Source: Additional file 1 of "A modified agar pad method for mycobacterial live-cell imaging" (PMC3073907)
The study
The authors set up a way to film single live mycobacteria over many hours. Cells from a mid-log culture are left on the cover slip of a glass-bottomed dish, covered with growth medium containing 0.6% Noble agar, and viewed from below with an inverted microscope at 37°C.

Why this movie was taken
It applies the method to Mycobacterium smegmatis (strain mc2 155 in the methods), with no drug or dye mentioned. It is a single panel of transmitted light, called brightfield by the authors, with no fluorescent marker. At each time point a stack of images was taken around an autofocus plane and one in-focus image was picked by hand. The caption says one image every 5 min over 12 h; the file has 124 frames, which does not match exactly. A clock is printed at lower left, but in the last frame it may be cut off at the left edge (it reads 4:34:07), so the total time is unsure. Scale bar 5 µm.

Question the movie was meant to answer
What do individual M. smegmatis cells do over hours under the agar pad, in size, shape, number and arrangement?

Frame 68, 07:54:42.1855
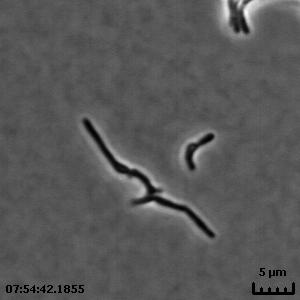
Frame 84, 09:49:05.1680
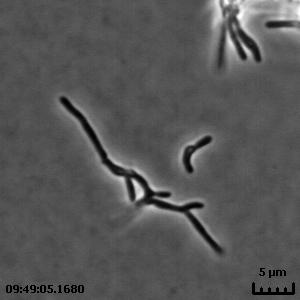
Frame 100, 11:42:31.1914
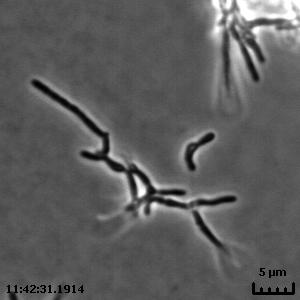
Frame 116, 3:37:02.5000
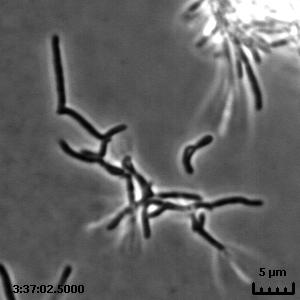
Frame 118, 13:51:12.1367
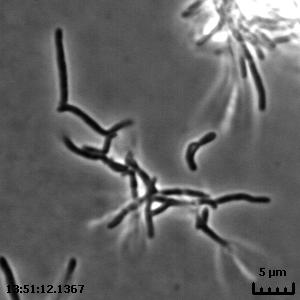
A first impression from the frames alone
At most breaks one of the two sister new poles elongates first, often by an hour or more. Frames: the first division sends out both new poles within a similar period. At later junctions one arm becomes several µm long while the other is a nub, out of focus or absent: the 8:16 arm leads and a second arm is clear only after about 12:25; the 10:00 stub leads a slow companion; the 12:07 corner shows one stub from 13:15 and a second only near 14:19. Where ownership can be guessed from alignment, the leader often seems to belong to the inner sister, while the outer sister has the free, fast old tip. Established: mycobacterial new poles have a lag and old poles usually dominate. Inference: a cell with a very active old pole may delay its new pole through competition for Wag31 or wall precursors, so the sister without such a pole starts first. Obstruction or tilt out of focus could mimic this.

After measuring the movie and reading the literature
Sister bacteria's new ends rarely start together
At all five breaks in one family of mycobacteria where both fresh ends could be followed, one came into view roughly an hour or more before the other, but the movie cannot show which sister owns the early end or why it leads.

Two points come first. Which sister owns an arm could not be established without a label, and my attempt to test it failed its own check. Without z-stacks, all onsets are times of coming into view.

When a mycobacterium divides, the daughters stay joined at a corner and each has a new pole there. In one family of M. smegmatis, 5 of 5 breaks where both arms can be followed have a leader; 2 more cannot be scored. Lead and second arms appear at frames 86-88 and 98-100 (10:00 corner), 98-102 and 110-112 (11:20), 112-113 and 120-121 (12:07), and 104-108 and 116-120 (lower right), about 57-90 min apart. The first division, offered as the even case, is also uneven, 2.1 against 0.6 um at frame 67. At 8:16 and 8:20 the second pole overlaps its sister or lies out of focus, so the 12:25 onset is not a growth time. In BCG, 1 of 1 scored division has a leader, by 12-18 h.

The cause is undecided. The reader proposed that a fast old pole holds back the new pole of its own cell. At the first division the leader's old tip is the slower one, 1.24 against 1.60 um/h, which favours this. In BCG it is the faster one, about 3.1 um in 26 h against almost none, which opposes it. By brightness paths the later leader looks inner at 3 of 6 corners, outer at 2 and tied at 1, but the same test gave both arms to one cell at 3 of 3 corners where the second arm was tried.

The simplest account is that each new pole waits a variable time. The published wait is 2.9 +/- 0.8 h, and removing the sister does not abolish it (PMC6978421). Two independent waits would differ by 0.90 h on average. The mean gap here fits (19%), but four gaps all near an hour or longer are unlikely (2.6%), and the BCG gap is long against the 6.2 +/- 2.2 h lag of M. tuberculosis. Growth out of plane, which the authors name as a problem, may stretch the gaps, or sisters may truly differ.

The source paper mentions only asymmetric growth in general. What remains new is a handful of sister gaps; two key papers could not be opened. Labelled, z-stacked sister pairs in number would settle it.

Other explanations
1. A strong old pole delays its own cell's new pole (the reader's idea). About 10%. FOR: at the first division the leading arm's cell (lower) has the slower old tip, about 1.24 against 1.60 um/h measured from a fixed junction point over frames 44-68; 3 of 6 later leaders look inner; Wag31 partly moves from old to new poles. AGAINST: the leader looks outer at 11:20, the cell with the free old tip; in BCG the leader's old tip advanced about 26 px (3.1 um) over frames 44-96 and the laggard's about 1-4 px. On old-tip speed the score is 1 for, 1 against.

2. A robust sister starts first (fast old pole and early new pole together). About 10%. FOR: BCG, 11:20. AGAINST: first division, 12:07.

3. Focus or overlap alone: poles start together but one is out of plane. About 15% as the main account of the 5 scored breaks, about 50% at each of the 2 unscored ones. FOR: authors picked one plane by hand and report Z movement, and later call z-plane growth a limit; the second arm at 10:00 is defocused. AGAINST: at 12:07 and lower right both arms end dark and sharp yet still start apart.

4. Obstruction by the sister. About 5% as main cause. FOR: late nubs at 10:00 and 11:20 are squeezed between leader and a cell body. AGAINST: removing the sibling did not abolish the lag in AFM work.

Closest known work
Nearest opened: PMC6978421 (Hannebelle 2020). Same: new poles lag by a variable 2.9 +/- 0.8 h, sister contact is not the cause, Wag31 partly moves from old to new poles; Fig. 5b plots two sibling new poles (legend read, figure not viewed). Left as new: the gap between sisters at each break, and which sister leads, which I did not find in the passages read.

PMC5871693 (review, passages read): new-pole lag, LamA brake, accelerator and alternator sisters; no sister-onset order in those passages.

PMC3438161 (Joyce 2012, same group and method; passages read): more than 2-fold difference between fast and slow poles of a cell; z growth limits the data. Not two sister poles at one break.

PMC5596344 (Botella 2017; passages read): wall synthesis matures at the new pole. PMC9678360 (LamA; term search only): nothing relevant found.

Aldridge 2012 and the Kieser & Rubin review, tried by id, are not in the open collection, so an existing sister comparison there cannot be ruled out.

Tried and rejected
Ray tracing of arm length leaked along bodies or lost junctions; only monotone stretches used (for the first division's upper arm, only frames 67-77). A check was a syntax error. Phase-correlation drift was replaced by template matching. BCG skeletons carry spurs; only the free tips and arm ends were used, cross-checked on gridded zooms. Least-bright-path ownership passed at the first division but contradicted itself at 3 of 3 later second arms, so it is not relied on. Rejected: the 12:25 onset at the 8:16 corner; the claim that the first division is even; and my own earlier, firmer statement that the inner-sister idea is contradicted, because the first division's old-tip speeds favour it.

